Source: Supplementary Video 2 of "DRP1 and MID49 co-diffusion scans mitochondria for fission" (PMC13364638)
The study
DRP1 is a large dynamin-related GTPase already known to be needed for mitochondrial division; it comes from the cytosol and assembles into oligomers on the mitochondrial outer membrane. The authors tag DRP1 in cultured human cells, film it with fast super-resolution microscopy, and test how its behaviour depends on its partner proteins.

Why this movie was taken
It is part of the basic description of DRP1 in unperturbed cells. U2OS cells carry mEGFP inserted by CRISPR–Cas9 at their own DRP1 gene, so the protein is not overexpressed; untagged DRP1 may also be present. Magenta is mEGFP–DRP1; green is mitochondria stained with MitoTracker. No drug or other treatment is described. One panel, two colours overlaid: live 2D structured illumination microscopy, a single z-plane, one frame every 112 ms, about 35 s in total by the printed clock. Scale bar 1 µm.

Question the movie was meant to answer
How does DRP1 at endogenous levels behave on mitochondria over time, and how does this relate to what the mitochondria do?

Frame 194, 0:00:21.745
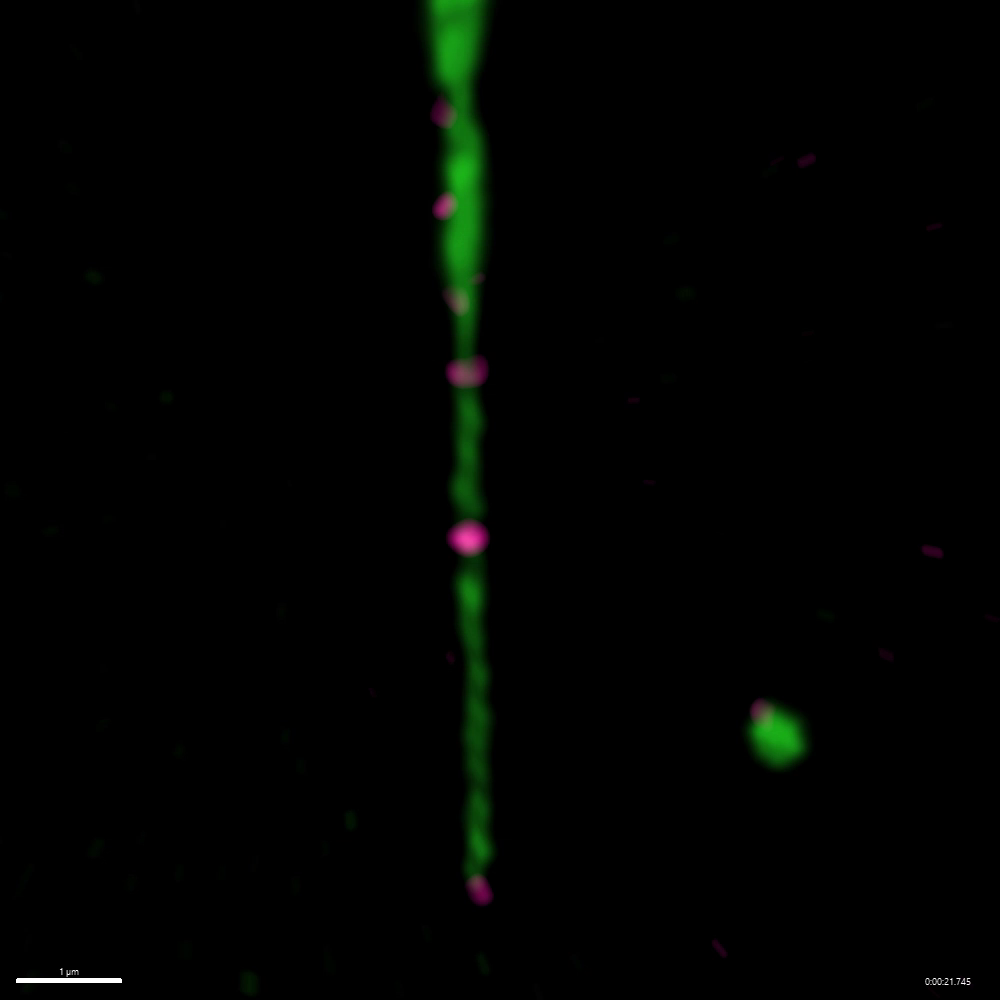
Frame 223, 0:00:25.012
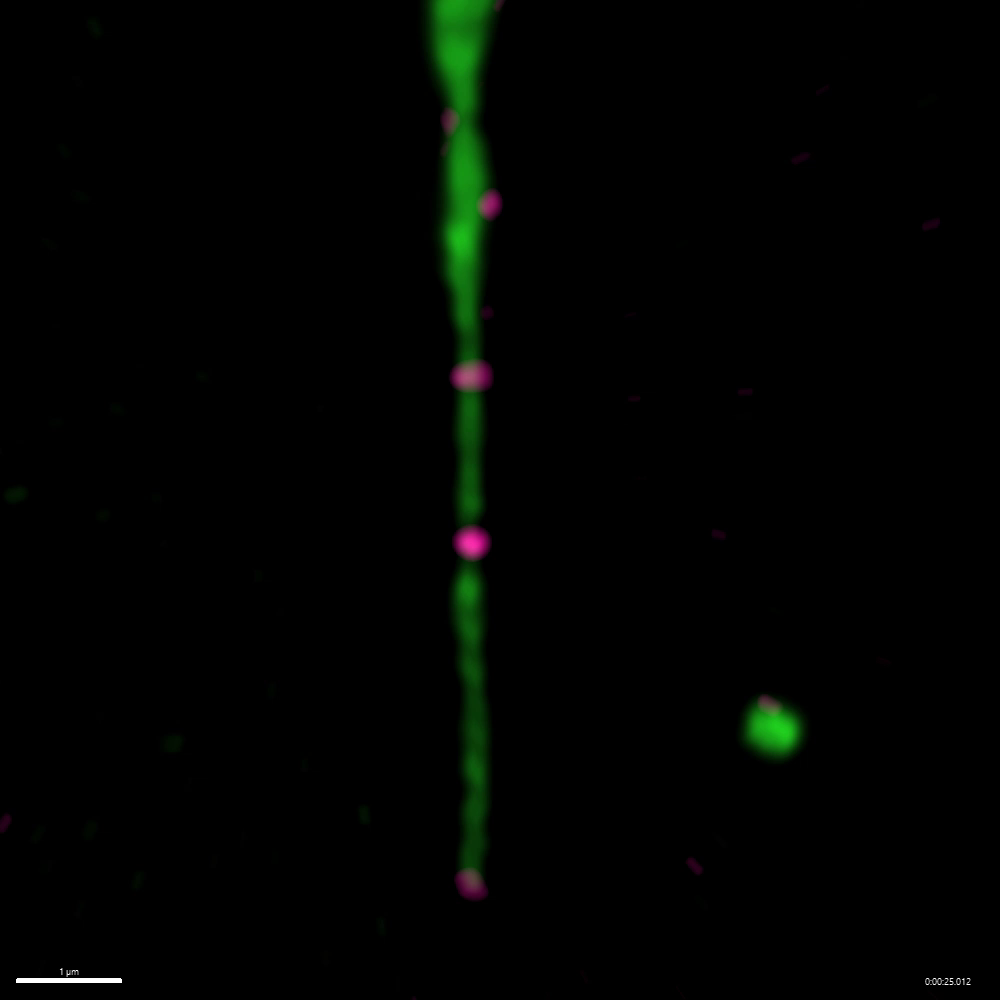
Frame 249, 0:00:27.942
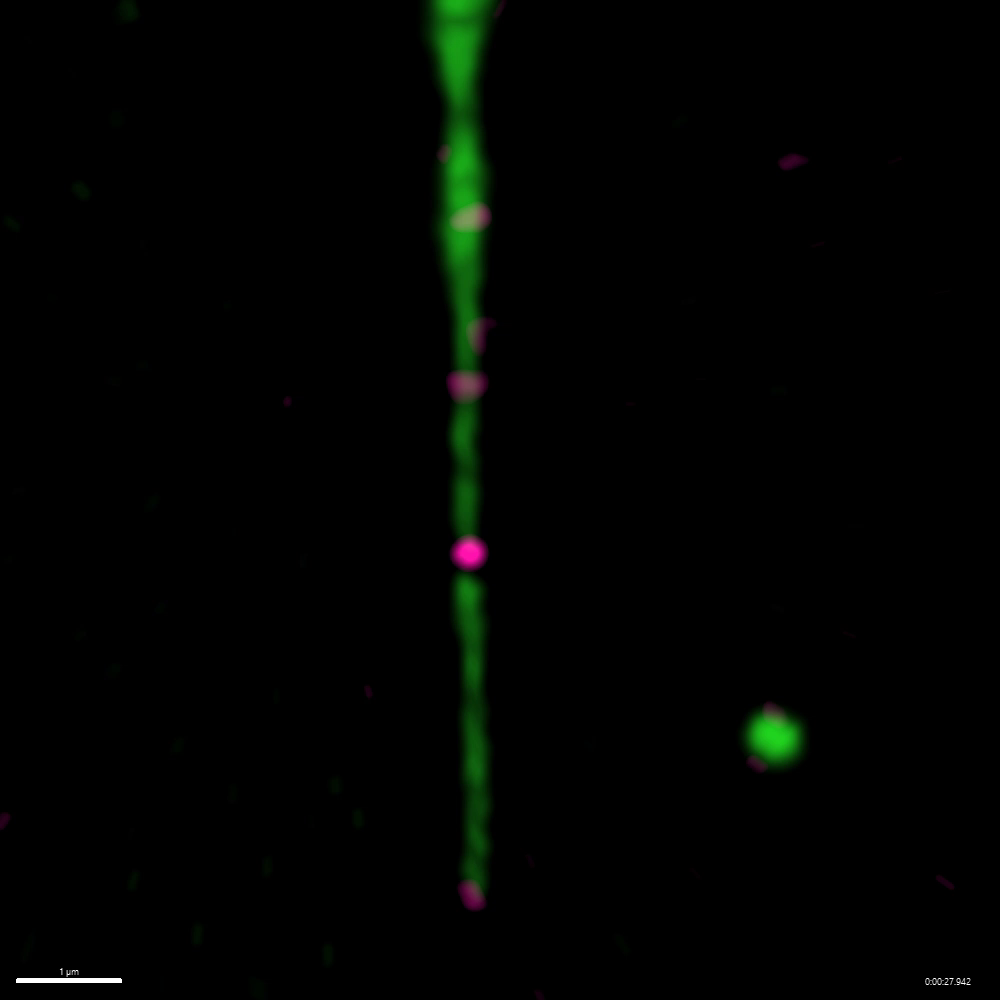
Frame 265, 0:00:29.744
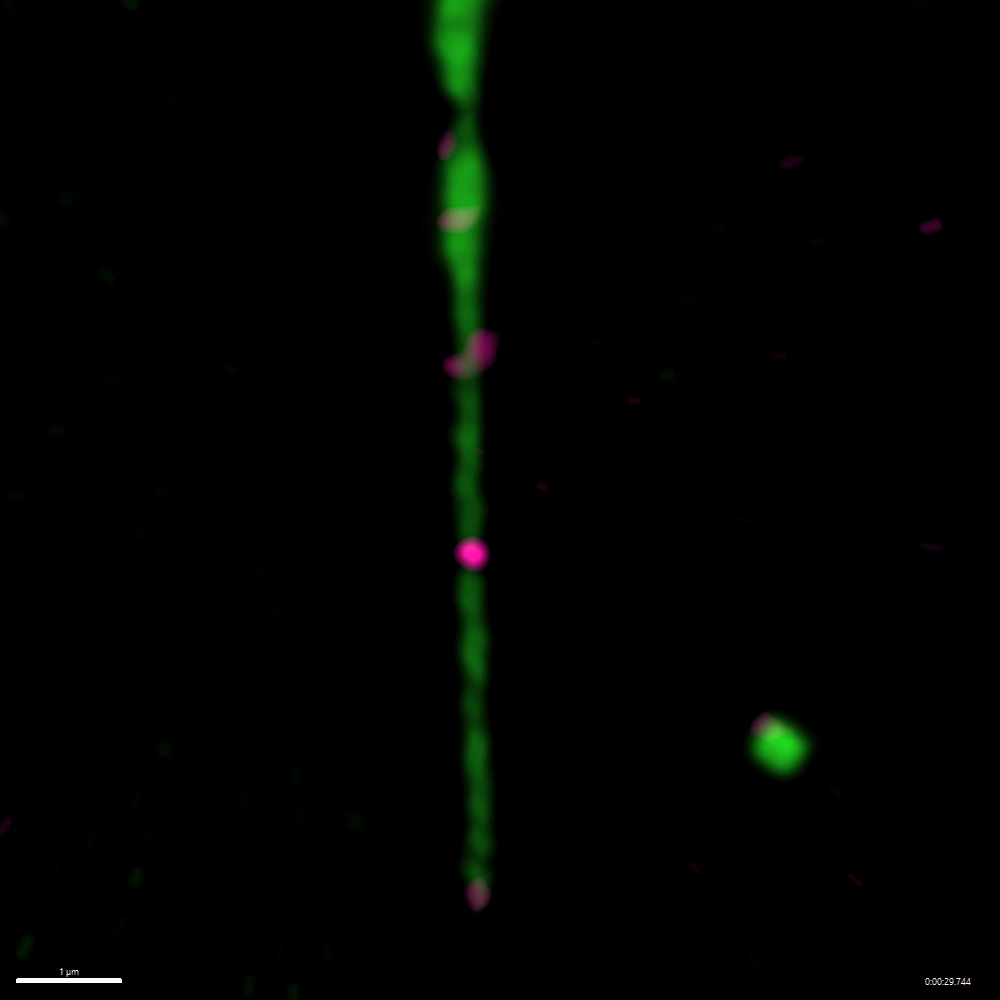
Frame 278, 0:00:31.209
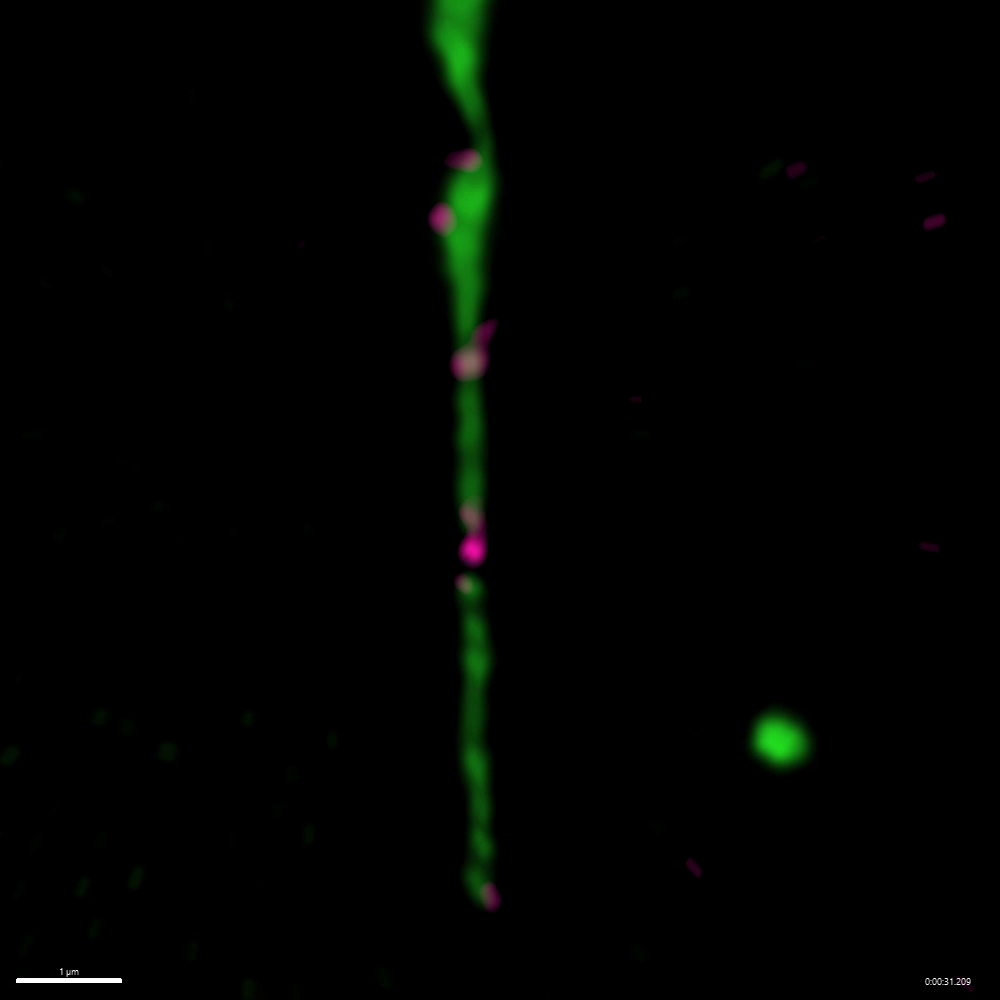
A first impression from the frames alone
The neck tightens and persists with DRP1 beside it or absent, and it does not divide. Seen: the matrix thins strongly by frames 265-268 while DRP1 lies on the flank tipward of the minimum. A cluster enters the notch around frames 278-297 without cutting it. At frames 309-313 the neck is still narrow with no DRP1 in the notch. Known: ER and actin can narrow mitochondria independently of DRP1. Inference: on the same mitochondrion as a DRP1-marked division, a second constriction appears to be powered by something else. DRP1 near a neck may avoid its minimum or fail to wrap it. Untagged DRP1 or an out-of-plane arc could be missed.

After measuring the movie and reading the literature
A mitochondrial neck tightens with no DRP1 visible
In one movie a narrow neck on a mitochondrion tightened in under a second while visible DRP1, the division protein, sat about 0.3 micrometres away; what pinched it was not imaged, and similar pinching without DRP1 is already known.

What is missing comes first: ER, actin and the outer membrane were not imaged at this neck, there is one z-plane, untagged DRP1 may exist, and no DRP1-depleted control was available. The cause of the constriction is therefore untested.

What is seen, in one neck: matrix width falls from 237 nm (frame 261) to 165 nm (frame 268) and summed matrix signal halves, while the thread, base, bulb and a separate round mitochondrion keep their signal. In 19 of 19 frames from 262 to 280 no DRP1 is detectable within 94 nm; the nearest particle is mostly 0.3-0.4 um tipward. The onset precedes the thread's final break (frame 284/285) by about 2.5 s, although the matrix at that site was already interrupted. In frames 293-313 the neck is again narrow and DRP1-free in 21 of 21 frames.

Several measurements go against the first reader. The neck is not one fixed structure: it opens to 285 nm in frames 81-150 and its minimum later moves about 0.55 um. DRP1 does not generally avoid it: it lies within 94 nm in 100% of frames 1-25 and 91% of frames 181-235. Of 61 frames narrower than 200 nm, 21 carry DRP1 and 40 do not. The neck is no narrower than the plain thread, and the movie ends about 5 s after tightening. The slight widening during the later DRP1 visit falls exactly on the break frame, so recoil, not DRP1, is its simpler cause.

One neck in Video 1 repeats the core pattern: about 137 nm, DRP1 in 9% of frames 60-155, then visited without division. Its response to DRP1 is mixed. Video 6 has a similar neck by eye only; Video 3 was not measured. The count is thus 2 measured necks.

Best reading: reversible constriction without a visible local DRP1 assembly driving it at that moment (about 0.65). Hidden DRP1, earlier DRP1 shaping, local tilt and matrix-only narrowing remain open.

Most of this is known. The source paper states that fission sites are preconstricted and that most oligomers do not divide anything; the figures I opened (Fig. 1, Extended Data 2 and 3) show dividing sites only. The nearest paper opened, PMC5472732, shows reversible matrix constriction that does not depend on Drp1; PMC4755738 shows constrictions in U2OS cells that do not divide. What remains is a fast, endogenous-level example, and a reason to count DRP1 occupancy over many necks, as a reviewer asked.

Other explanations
1. Untagged, small or out-of-plane DRP1 (about 0.2). For: the paper cannot exclude untagged DRP1; one z-plane; background clipped in display; no exact detection limit could be set. Against: the DRP1-marked dividing site on this mitochondrion is very bright, an analogy, not a test.
2. Earlier DRP1 pre-shaped the neck and left (about 0.2, can overlap with the main reading). For: occupancy in frames 1-25 and 181-235. Against: the neck opened to 285 nm in between; the step came about 3 s after DRP1 left.
3. Tilt or local exit from the focal plane (about 0.15). For: the tube bends in the same period; matrix signal halves. Against: FWHM falls too, flanks keep signal. Not excluded for the neck itself.
4. Only the matrix narrows under a wide outer membrane (about 0.3, compatible with the main reading). MitoTracker cannot tell.
5. Recoil from the division. The final break (284/285) comes about 2.5 s after onset, so it did not trigger the tightening; but the matrix was already interrupted at the division site by frame 262 and its DRP1 was stretching from about frame 274, so earlier partial release of tension is not excluded. Recoil is the likelier cause of the widening at frame 285 and may drive the later shift.

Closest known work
Nearest: PMC5472732 (opened in passages; CoMIC, neurons and cell lines): spontaneous, repetitive, reversible matrix constriction that does not depend on Drp1, is increased by Drp1 inhibition and occurs at ER crossings. Same: reversible matrix neck without DRP1 drive. Differs: perturbation-tested there, only observed here; here endogenous DRP1 is imaged at about 0.1 s.
PMC4755738 (opened in passages; U2OS GFP-Drp1): actin marks constrictions before Drp1 matures, some constrict without dividing; non-productive Drp1 puncta. Differs: ionomycin and 18 s frames in that movie.
PMC13627768 (opened in passages; review): rapid reversible pearling. Differs: periodic beads.
PMC13364638 (source, opened): preconstriction at dividing sites.
PMC7479153 and PMC11853634 (abstracts only, not opened): GFP-tag effects on Drp1; phototoxic pearl-necklace mitochondria, a caution.
Left as new: only a fast, endogenous-level example.

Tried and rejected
Global focus drop or duplicate frames as cause: rejected. 'DRP1 avoids the minimum': rejected as a general rule. 'One neck persists': rejected. Final break as trigger of the tightening: rejected by timing. 'DRP1 arrival opens the neck': kept in my first draft, now withdrawn because widening falls on the break frame and Video 1 is mixed. Video 1 tracker jumps to another site from about frame 234, so later values are not used. Row-wise widths replaced by axis-normal profiles. First script failed. Off-mitochondrial specks were 2D sums, not comparable with line sums, so no detection limit is claimed. Primary tension-and-fission paper not returned by search, so not cited.

